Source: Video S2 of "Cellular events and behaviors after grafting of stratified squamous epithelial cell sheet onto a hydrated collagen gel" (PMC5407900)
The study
The authors grow normal human epidermal keratinocytes (NHEK) into a multilayered epithelial sheet on a temperature-responsive insert, release it by cooling, and place it basal side down on a type I collagen gel as an in vitro model of grafting onto a wound bed. They then follow the cells in the different layers by time-lapse imaging and immunostaining.

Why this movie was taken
It is one of several time-lapse recordings covering successive periods after grafting. It focuses on the periphery of the sheet from 2 to 4 days postgrafting; the caption mentions no fibroblasts in the gel, unlike those of later videos. Single-panel phase-contrast view with no fluorescent marker, so colours do not report any molecule. The black side bars are not part of the image. No clock or scale bar is visible; frame interval and scale are not stated. The paper does not specifically identify the yellowish band.

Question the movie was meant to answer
How do the edge of the grafted sheet and the cells near it behave during this period, and if anything moves, in which directions and how coordinated is it?

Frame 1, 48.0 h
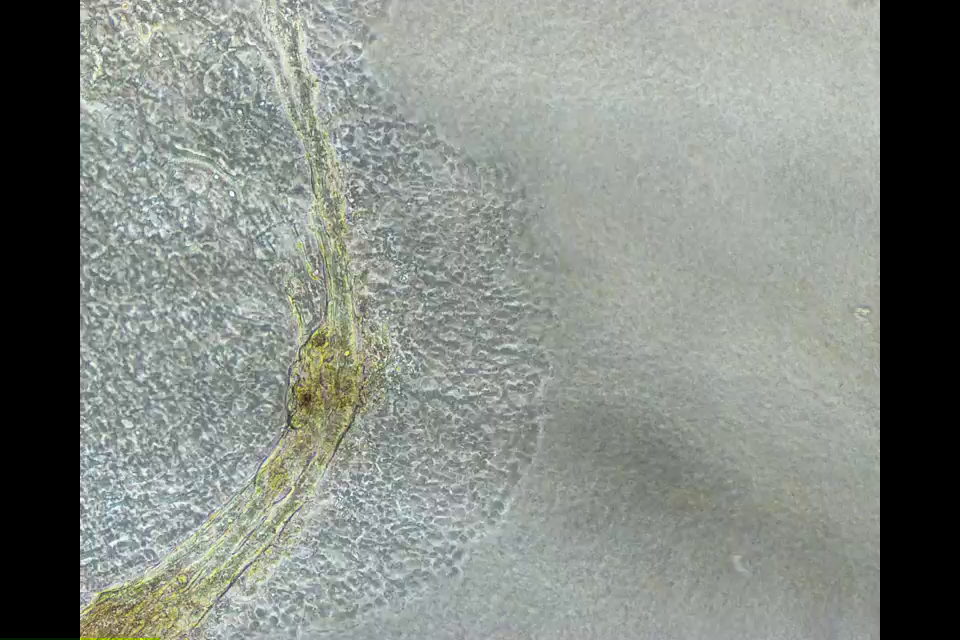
A sheet of human epidermal keratinocytes has been laid basal side down on type I collagen, and by two days cells already occupy the gel beyond what is probably its original rim. In stratified epidermis, basal cells grip the matrix through integrins and divide, while the layers above differentiate and stay locked together by desmosomes and cadherin junctions. A free edge removes neighbours on one side, and in other keratinocyte systems this prompts cells to spread, extend lamellipodia and crawl outward while still attached to one another. With no fibroblasts mentioned in the gel, any movement here should come mainly from the keratinocytes and their grip on collagen.

The dense, folded band is probably the thickened or curled graft margin, perhaps with cornified layers and dead cells, since thick material scatters light strongly; the frame cannot prove this. Inside it, overlapping cells blur together, as expected of a multilayered graft. Outside it, more readily resolved cells form a continuous cobblestone apron with a smooth, convex front facing bare collagen. Few if any cells lie detached ahead, so cohesion appears intact. The apron suggests earlier outgrowth, but later frames must show whether the front, the band and the cells behind move together.

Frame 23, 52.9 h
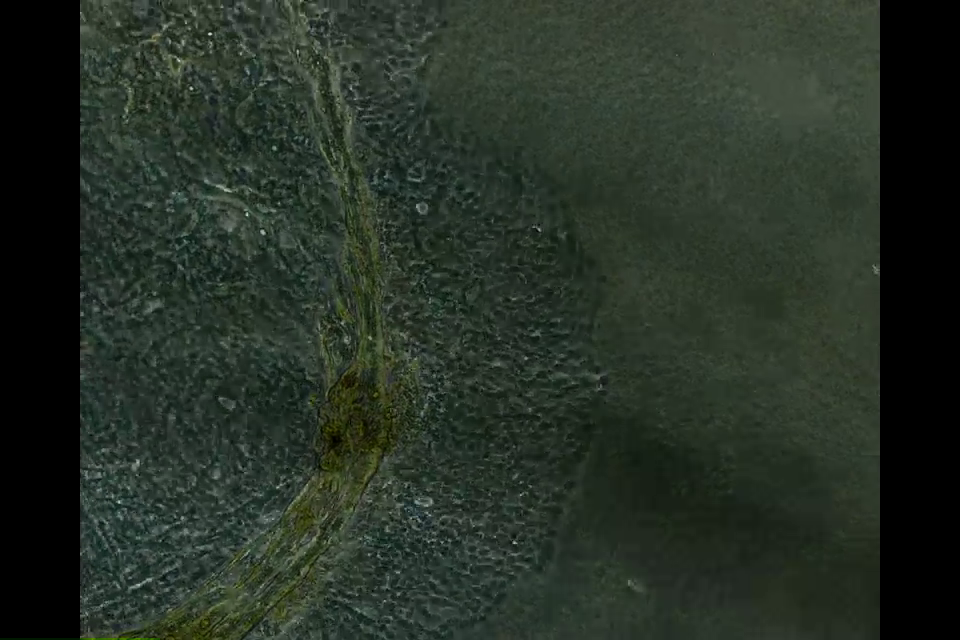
The graft is advancing as one connected tissue. The apron front has moved about three cell widths over bare collagen, unbroken and still mostly rounded, with no cells breaking away. The whole field travelled the same diagonal way: cells deep in the graft, the thick band with its knot, and the apron all moved at nearly equal speed, with a component along the margin about as large as the outward one. Migration is therefore not confined to the edge row, which answers the first note's question about whether the three regions move together. The fine texture of the bare collagen stayed still, so this is real migration over the gel, not stage drift.

The front outran the band by about a cell width, so the apron widened. Its cells probably spread and crawl on collagen while junctions transmit tension to the tissue behind; basal cells crawling beneath the graft could equally push or carry it. The strong sideways component is hard to explain by pull from the free edge alone. In other work, confluent human keratinocyte (HaCaT) sheets moved in one direction over millimetres without any edge (PMC6131553). The rounded cells could be dividing, dying or shed.

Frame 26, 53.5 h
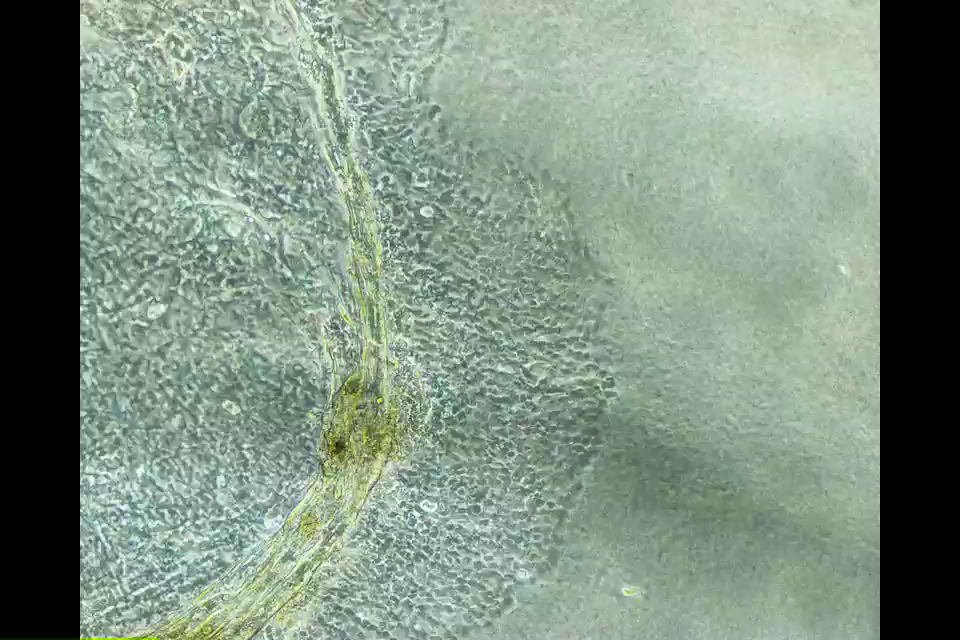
The graft keeps migrating as one coherent tissue, with no visible change in behaviour. Over this short interval cells inside the graft, the thick band with its knot, and the apron all shifted by roughly half a cell width in the same diagonal direction. Inside the graft and at the knot the component along the margin was at least as large as the outward one; at the front the outward part was somewhat larger. Bright cells on both sides of the band kept their spacing from it, so the cells are not visibly sliding past one another. This fits a layer held together by junctions, with traction on collagen probably shared by many basal cells rather than supplied by the front row alone. Any further widening of the apron is too small to judge here.

The collagen texture ahead of the front did not move, so the step belongs to the tissue. The sharper cell outlines come with a field-wide rise in illumination, so they are not evidence of spreading or differentiation. The front remains unbroken, with no cells detaching.

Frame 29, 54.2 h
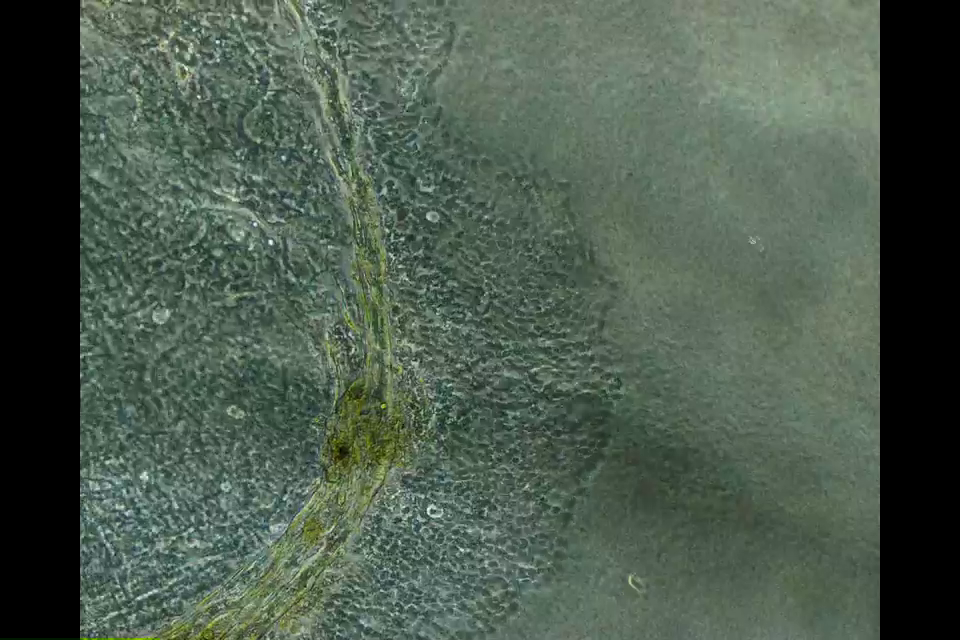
The graft continues its advance as a unit. Cells deep in the graft, the knot in the thick band and cells in the apron all moved by a similar small step in the same diagonal direction, at least as far along the margin as outward inside the graft, so neighbours kept their spacing. The front also moved outward and remains continuous, but any extra spreading of the apron is too slight to separate from this shared motion. Such uniform displacement fits junction-coupled cells transmitting traction from collagen-bound basal keratinocytes, though the basal layer itself cannot be singled out here.

Inside the graft, one bright cell went from oval to nearly circular while travelling with its neighbours. It could be rounding for mitosis, dying or being shed; without a division or ejection, none is established.

The specks over the gel are mobile and probably floating, so they say little about the tissue. The gel's own texture is still, and that shows the shared step is migration. Overall dimming is an illumination change, not a cell response.

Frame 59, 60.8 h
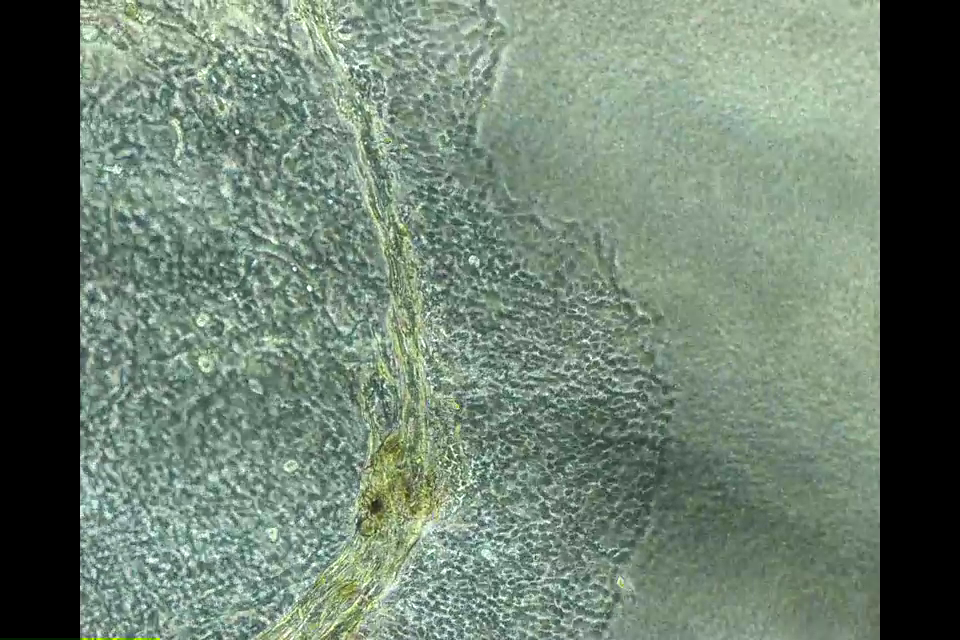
The whole graft keeps migrating outward and equally far along its margin, now by about four cell widths at a fairly steady pace, with its front unbroken. The edge is no longer a single arc. As the tissue slides along its margin, a second bulge of apron has entered the field beyond a shallow concavity, which began to show by about 54-56 h. Neighbouring parts of the edge are therefore not equally far advanced, though they stay joined.

This longer interval also exposes a difference that short steps hid: bright cells inside the graft gained roughly a cell width on the knot in the thick band, and apron cells drew ahead of it. The band therefore lags slightly. It is probably thick, passive material towed by living cells, with basal keratinocytes crawling on collagen beneath and beyond it, though the layers are not resolved. The knot's slower movement also argues against the band dragging the apron forward.

The collagen texture ahead of the front stayed still, confirming real migration. Several rounded cells persisted for more than six hours without visibly dividing, so ordinary mitosis is less likely for them; dying or loosening cells in the upper layers are better candidates.

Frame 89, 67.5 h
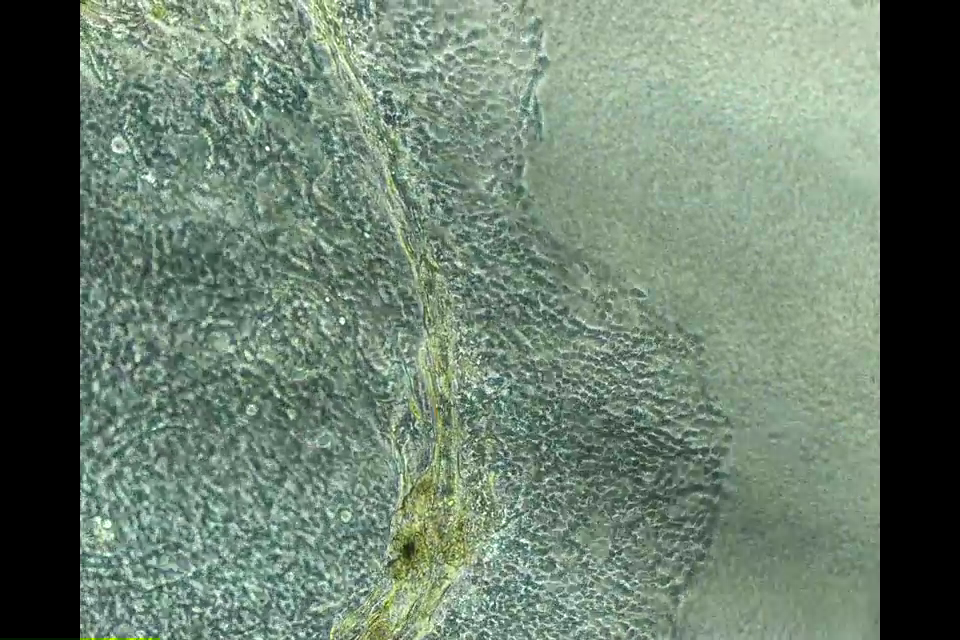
The graft still advances as one connected tissue at a steady pace, but its cells no longer all move alike. Cells deep in the upper graft have turned to move mainly outward and more slowly, while those nearer the knot, like the front, still go farther and keep a large component along the margin. Until about 60 h the field had moved almost uniformly, so this is a real change of heading in one region. The living sheet is therefore stretching or shearing internally, probably because traction on collagen varies by region and junctions pass it on only partly.

A tracked interior cell gained well over a cell width on the knot while the apron widened ahead of it, supporting the towed-band idea. A cluster of rounded cells carried in from the interior shows that movement reaches deep behind the edge.

One pale oval cell appeared within the graft, then became smaller, rounder and brighter while drifting with its neighbours, without dividing. Loosening or death in an upper layer is plausible but unproven.

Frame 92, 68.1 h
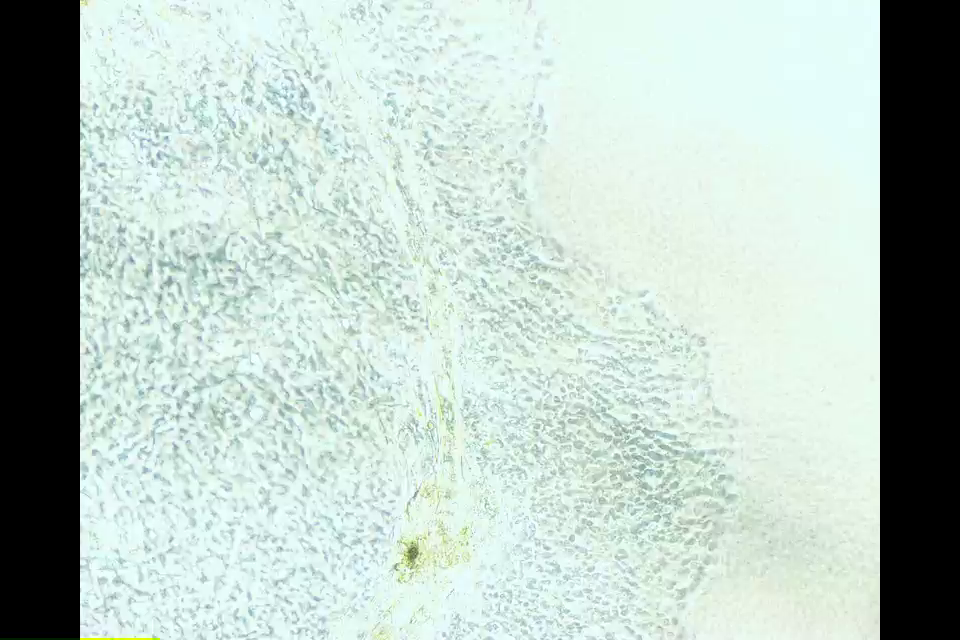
The graft probably continues its slow migration, with no visible change in behaviour. The dark knot in the thick band and the apron front both shifted by well under a cell width, the knot about as far along the margin as outward. The front remains continuous, with no cells breaking away onto the collagen, so cell-cell cohesion appears to hold. The step is too small to test whether the band still lags behind the living cells.

The band's fading and the loss of the bright rounded cells inside the graft coincide with strong overexposure, so they do not show that material dissolved or that cells were shed.

Many apron cells still lie in slanting rows that point toward the front, some 25-30 degrees away from the diagonal path the tissue is taking. Tension directed outward through junctions could align cells this way, as in other migrating epithelia, but the rows do not simply mark the direction of travel and cannot show where the force arises.

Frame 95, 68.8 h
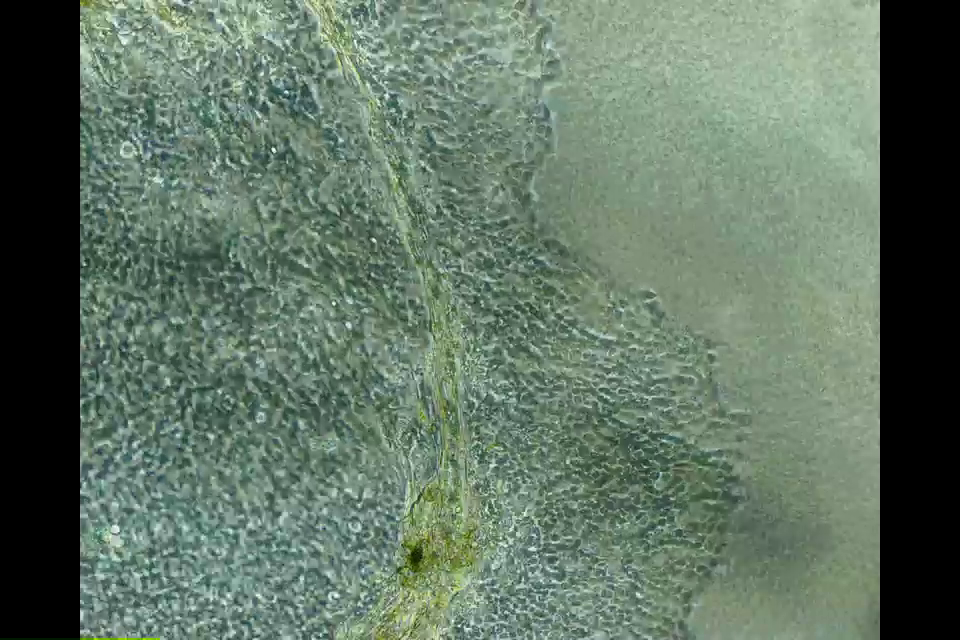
The graft probably continues its slow migration, with no visible change in behaviour. The knot and parts of the apron front again shifted by less than a cell width, the knot about equally outward and along the margin, too little to show whether the band is still lagging.

With exposure back to normal, the thick band shows its folds and knot intact, and rounded cells, including a cluster deep in the graft, are visible again. The band had therefore not dissolved, and there is no sign of mass shedding. These rounded cells are probably the same ones seen earlier and, if dying or loosening, are still held on or within the upper layers.

The front is unbroken and keeps its uneven outline, with a broad lobe lying ahead of the indentation. Cells probably advance at different rates along the edge while junctions keep them connected. The slanting rows persist within that lobe, consistent with sustained tension or directed crawling, though neither is measured here.

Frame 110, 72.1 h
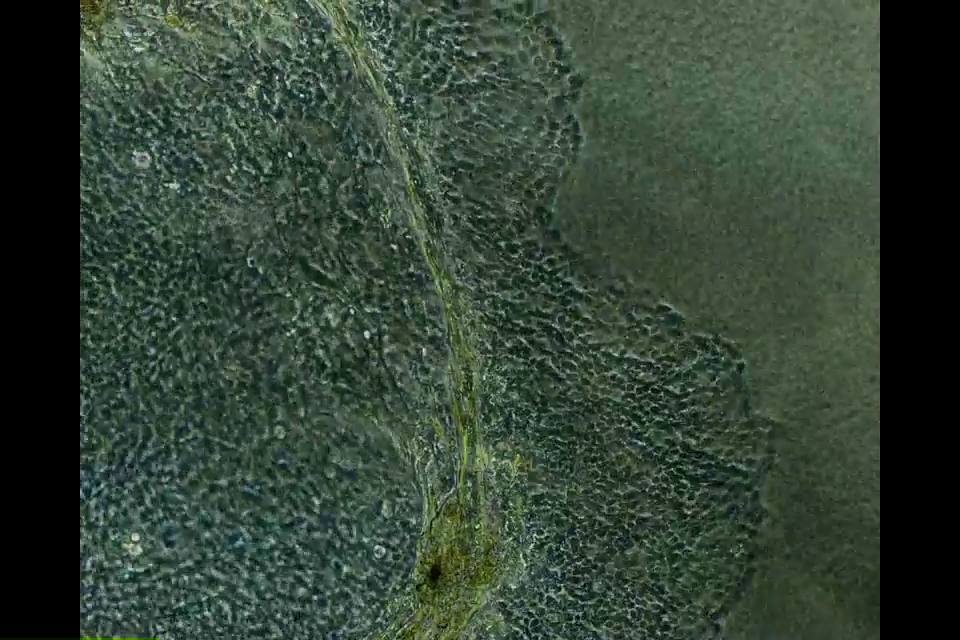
The graft keeps advancing at a steady pace as one connected tissue, and its heading is swinging from diagonal toward straight outward, most clearly inside the graft. The front gained roughly two cell widths on collagen, more than the thick band and knot, so the apron widened again. Cells near the edge are probably still pulling ahead by crawling and spreading. Two rounded lobes flank the indentation, which also moved forward, so this part of the margin is slower or less far along rather than stalled.

A cluster of rounded cells deep in the graft moved only about as far as the knot, or less, and mainly outward. A rounded cell nearer the knot moved diagonally and still gained roughly half a cell width on it. Internal shear persists, and whether the band lags depends on which neighbours it is compared with.

Just above the knot, yellowish flecks came into view on the band's outer side and persisted. The moving apron may be drawing out loose band material. The tracked rounded cells neither divided nor detached.

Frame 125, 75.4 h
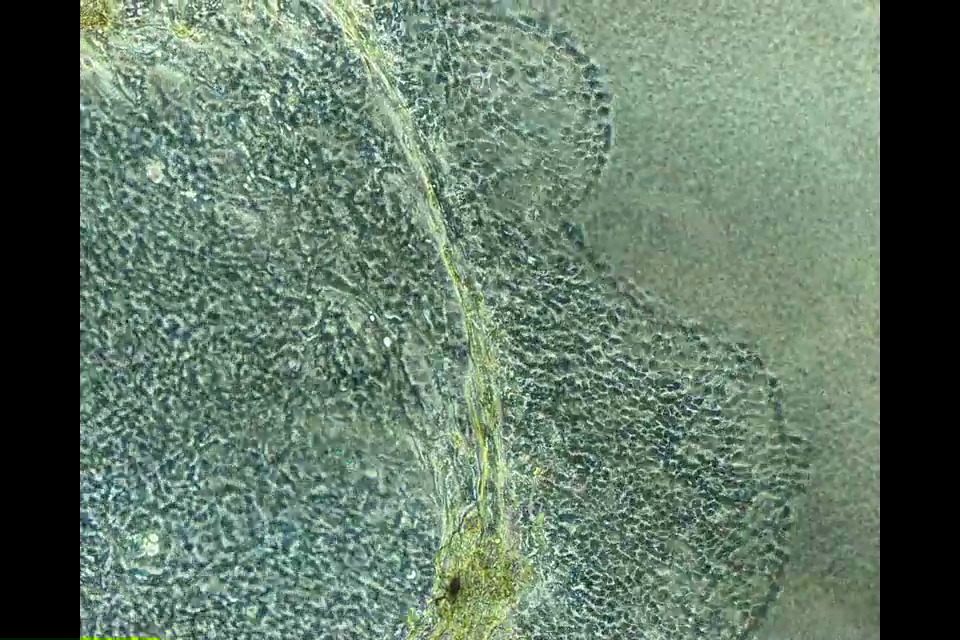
The front is now pulling clearly ahead of the tissue behind it. Both lobes advanced about two to three cell widths onto the collagen, while the band, its knot and tracked rounded cells inside the graft moved only about half to two-thirds as far. The apron therefore widened. Its cells probably crawl and flatten on the matrix faster than the multilayered graft can follow, with junctions keeping the front unbroken. The upper lobe's interior looks smoother and paler behind a rim of darker cells, which could mean thinning and spreading, though focus and brighter illumination may contribute.

The upper lobe's flank now bulges beside a sharper indentation, so advance remains uneven along the edge.

Deep in the graft, one rounded cell drifted diagonally along the margin while a cluster farther down moved almost straight outward; deep cells are thus not all "mainly outward", as at 72.1 h. Their differing paths suggest regional shear. Neither visibly divided or detached.

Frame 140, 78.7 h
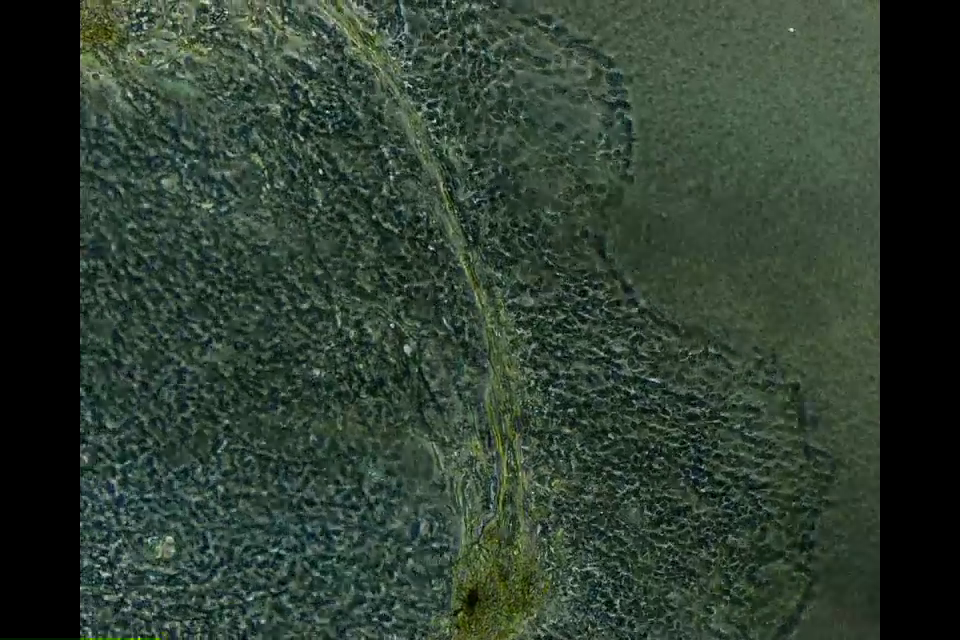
The graft is still one cohesive tissue with an unbroken front, but the upper lobe is beginning to move differently from the rest. In the lower region, displacement increases from the interior toward the edge: the rounded cluster deep in the graft moved only about one cell width, the band somewhat more, and the lower lobe's front about two. This gradient suggests that pull reaches the deep tissue through junctions but weakens with distance, so the living sheet is probably being stretched. Basal cells crawling beneath the graft at different speeds would look much the same.

The upper lobe's rim gained only about as much ground as the nearby band, so the clear lead of the front reported at 75.4 h does not hold along the whole edge. Cells in the inner part of that lobe turned to move the opposite way along the margin from the band and graft interior, while still inching outward. A zone of shear has therefore opened between lobe and band. The indentation moved forward and has not been left behind.

One pale, rounded interior cell became more irregular and less distinct while drifting diagonally, without visibly dividing. Degeneration is possible, but late dimming limits that reading.

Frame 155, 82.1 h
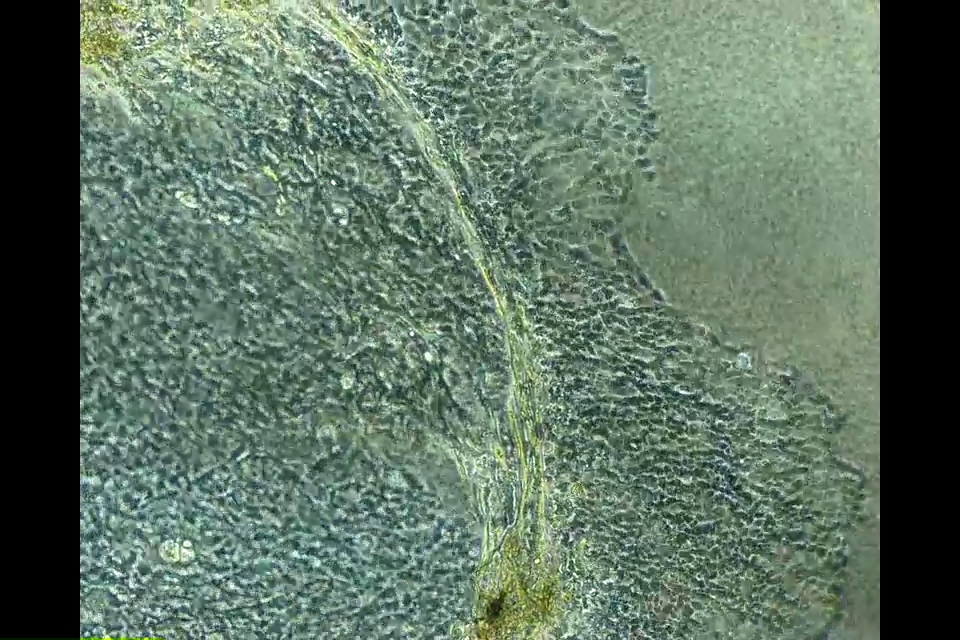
The graft's lower region keeps migrating outward, while the upper part of the same connected sheet has begun to circulate. Low down, movement again increases toward the edge: the rounded cluster deep inside moved a little over one cell width, the band and knot nearly two, and the lower lobe's front a little over two. Repeating this gradient strengthens the case that the living sheet is being stretched there, whether by pull passed through junctions or by basal cells crawling faster near the margin.

The upper lobe's rim gained about as much ground as the nearby band, but cells throughout that lobe now drift one way along the margin while the band and the upper graft slide the other way, with little outward motion left at the top. Unequal traction along the edge could set up such a shear. On the lobe's flank, cells lie as long, pale streaks fanning toward the front. They are probably flattened and elongated on collagen, though brighter illumination makes them easier to see.

Late in the interval a bright, rounded body appeared at the lower lobe's margin. It could be a cell rounding for mitosis, a dying cell or floating material.

Pale interior cells are distinct again, so the degeneration I suggested at 78.7 h was probably just dimming.

